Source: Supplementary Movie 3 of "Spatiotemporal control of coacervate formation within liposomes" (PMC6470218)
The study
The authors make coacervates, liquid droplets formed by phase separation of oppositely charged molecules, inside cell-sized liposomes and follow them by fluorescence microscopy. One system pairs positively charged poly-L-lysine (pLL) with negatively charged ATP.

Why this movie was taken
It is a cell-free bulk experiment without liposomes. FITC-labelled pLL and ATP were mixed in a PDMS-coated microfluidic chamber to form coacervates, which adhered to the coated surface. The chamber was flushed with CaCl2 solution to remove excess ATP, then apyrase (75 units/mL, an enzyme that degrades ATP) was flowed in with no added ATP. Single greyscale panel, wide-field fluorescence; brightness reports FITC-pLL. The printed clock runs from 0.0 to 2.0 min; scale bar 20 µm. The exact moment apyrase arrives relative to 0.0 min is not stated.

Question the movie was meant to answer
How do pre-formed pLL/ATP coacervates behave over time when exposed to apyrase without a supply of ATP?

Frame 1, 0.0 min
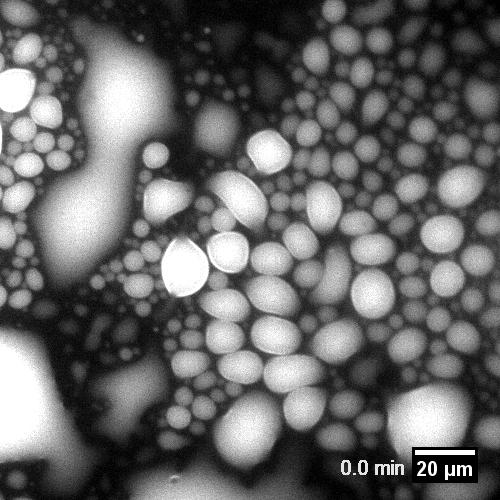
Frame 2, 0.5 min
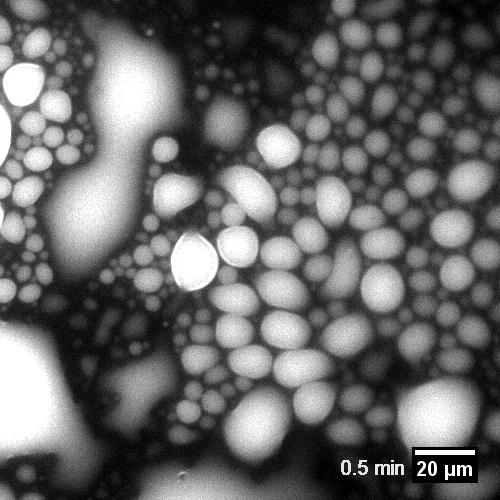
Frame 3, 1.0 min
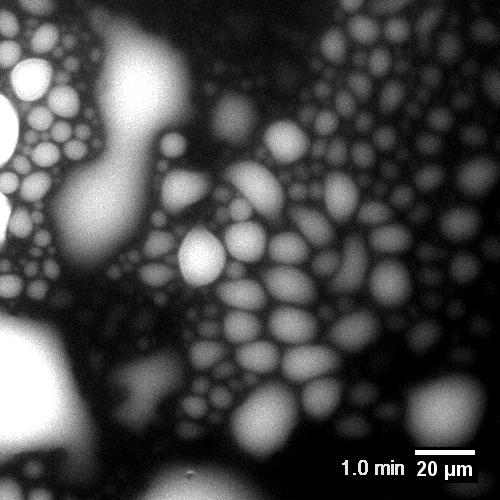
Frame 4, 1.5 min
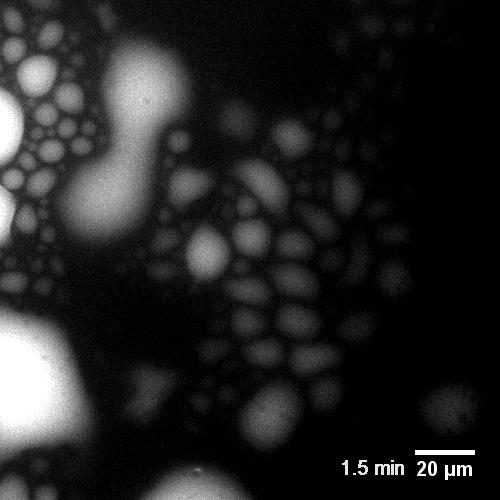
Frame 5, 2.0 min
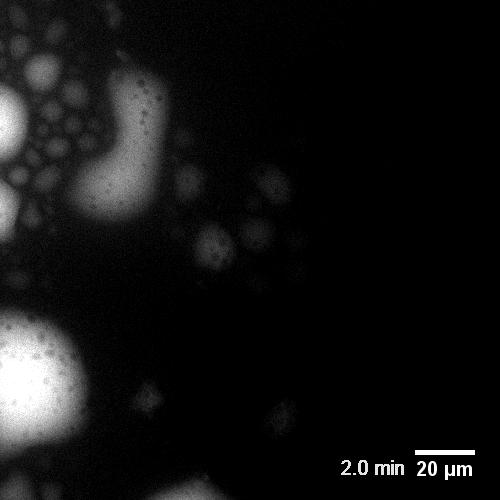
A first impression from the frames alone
Vacuole-like holes open late in large coacervates during ATP loss and line the margins facing the advancing dissolution. Seen: interiors are even at 0.0-1.0 min. Tiny dark spots appear at 1.5 min, and clear round holes at 2.0 min. In the upper pool they form a row along the right side of the arm that has lost most material. In the lower-left pool they lie along the upper and right margins. The earlier notes say these pools become hole-filled at 2.5 min and foam-like at 3.0 min; those frames are not in the sheets here. Known: vacuoles precede dissolution in some fuel-starved coacervates. Inference: apyrase or ATP loss reaches only an outer layer at first. That layer crosses into the two-phase region and nucleates dilute phase faster than it can drain out. If so, hole position would map how deep the reaction has penetrated. The lower-left core is saturated, so holes there may be missed.

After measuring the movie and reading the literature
A few large droplets hollow out before vanishing
When an ATP-destroying enzyme is washed over polymer–ATP droplets, at least four of the largest or last-surviving ones fill with holes shortly before they disappear, and the holes show no measurable preference for the edge or for the side where fading starts.

What could not be tested comes first. This is one field of one run, in wide field, with no ATP or enzyme label, no depth information and no enzyme-free or reversed flow. The cause of the holes is inferred.

Coacervates adhered to PDMS fade over a few minutes, broadly later toward the left and when larger, though not in a clean sweep (154 droplets). Four bodies clearly fill with holes before vanishing: the upper pool, the lower-left pool and two bodies at the left edge. In the upper-pool interior there are no detected holes through 1.0 min, where 14-15 of 15 synthetic 20%-deep holes are recovered; shallow ones could be missed. At 2.0 min the upper pool has 17 dark spots against 6 bright control peaks and the lower pool 16 against 5. Holes widen in the upper pool from about 1.5 to 2.8 µm in 30 s, and the lower pool becomes a foam.

The claim must stay narrow. In a stricter census of 45 bodies of at least 9 µm, only the two pools stand well above the control; a 22 µm body at lower right scored 0/0 and the central survivor 1/1, although both look mottled, and most others gave nothing. Those bodies dim within one or two frames, so their holes, if any, may be lost.

The proposed margin pattern is not supported. Holes are no nearer the edge than random points in either pool, and a rim-only pattern would have been caught. No rightward or upward bias is significant. The deepest upper-pool holes do lie along the right arm, and with 17 holes the test has only 29% power for a 70:30 bias, so a moderate bias remains open. In the lower pool, clipping of the bright core probably helps make holes look marginal; deeper ones appear when clipping falls from 13% to 2%.

My best reading is interior vacuolisation as ATP is lost, with slow draining of large bodies. Simple ATP washout, and holes confined to the PDMS face, remain possible.

The source paper reports only dissolution in minutes; Fig. 2 and the supplement passages read add nothing on holes. The nearest known result, in fuel-starved peptide/RNA coacervates, has the same order: several late vacuoles, growth or fusion, dissolution. Related droplets show it too, with larger ones first or only certain larger ones. What is left as new is an unreported instance in pLL/ATP.

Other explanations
1) Reacted outer layer facing the front (first reader), about 10%. For: deepest upper-pool holes lie right/top; weighted shifts all point that way. Against: no depth or side bias reaches significance; rim-only is excluded in projection for two pools. A 70:30 side bias is not excluded (power 0.29).
2) Optical detectability shapes the apparent pattern: holes give less contrast where a body is thick, and clipping hides the core. For: lower pool 30% clipped at 1.5 min, 13% at 2.0 min; at 2% clipping holes appear 45-53 px deep. Probably explains the rim impression there (about 60%); new holes could also simply have formed in the core by then. It can equally mask a true pattern.
3) ATP washout or Ca2+ exchange rather than enzyme, about 25% as contributor: the chamber was flushed with ATP-free CaCl2; no control separates them.
4) Holes at the PDMS contact (patchy dewetting), about 15%: bodies are adhered and leave fluorescent remnants. Foam mesh through the body speaks against it, but without z this is weak.
5) Noise or compression, under 2% for the two pools; likely enough for single dips in faint bodies.

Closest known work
Nearest: PMC7560875 (opened, passages). Peptide/poly-U coacervates short of fuel: several late vacuoles per droplet that grow or fuse until they dominate, then dissolution; explained by efflux hindered by a diffusion barrier. Same sequence. Differs: RNA/peptide, confocal, fuel runs out in bulk. Left as new here: only the material (pLL/ATP, adhered, washed with apyrase).
PMC10582082 (opened, passages): vacuoles when fuel runs low, larger droplets sooner, core unstable; calls vacuoles a previously shown dissolution pathway. Differs in chemistry.
PMC10275875 (opened, passages): enzyme added to DNA droplets; certain larger droplets form vacuoles that grow and burst. Differs: the polymer itself is cut.
PMC9400878 (opened): vacuoles before decay. PMC13485242 (opened): size threshold for vacuoles.
PMC8217494 (opened): ATP-K72 growth; no vacuole passage returned. PMC11891636 (opened): enzymatic ATP coacervate dissolution; no vacuole passage returned. PMC4756681 (abstract only): polylysine/DNA droplets vacuolise in an electric field.

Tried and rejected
Rim, right and up bias, plain and contrast-weighted, 2 pools x 2 frames: none significant. Brightness-matched left-right: p=0.20, 0.43 in frame 5. Early-frame counts near the rim were contaminated by neighbours and replaced by an interior test with synthetic holes. Body-by-body census: my earlier impression that holes are general to large bodies and start first at far right was not borne out. The census detector is conservative (10 and 4 holes where the first found 17 and 16), so its zeros are not proof of absence. Frame-6 bright-peak control fails in the upper pool (15 dark, 26 bright). Front-timing script failed once, rerun in a check. No pLL/ATP plus apyrase vacuole paper was found, which is not proof of absence.

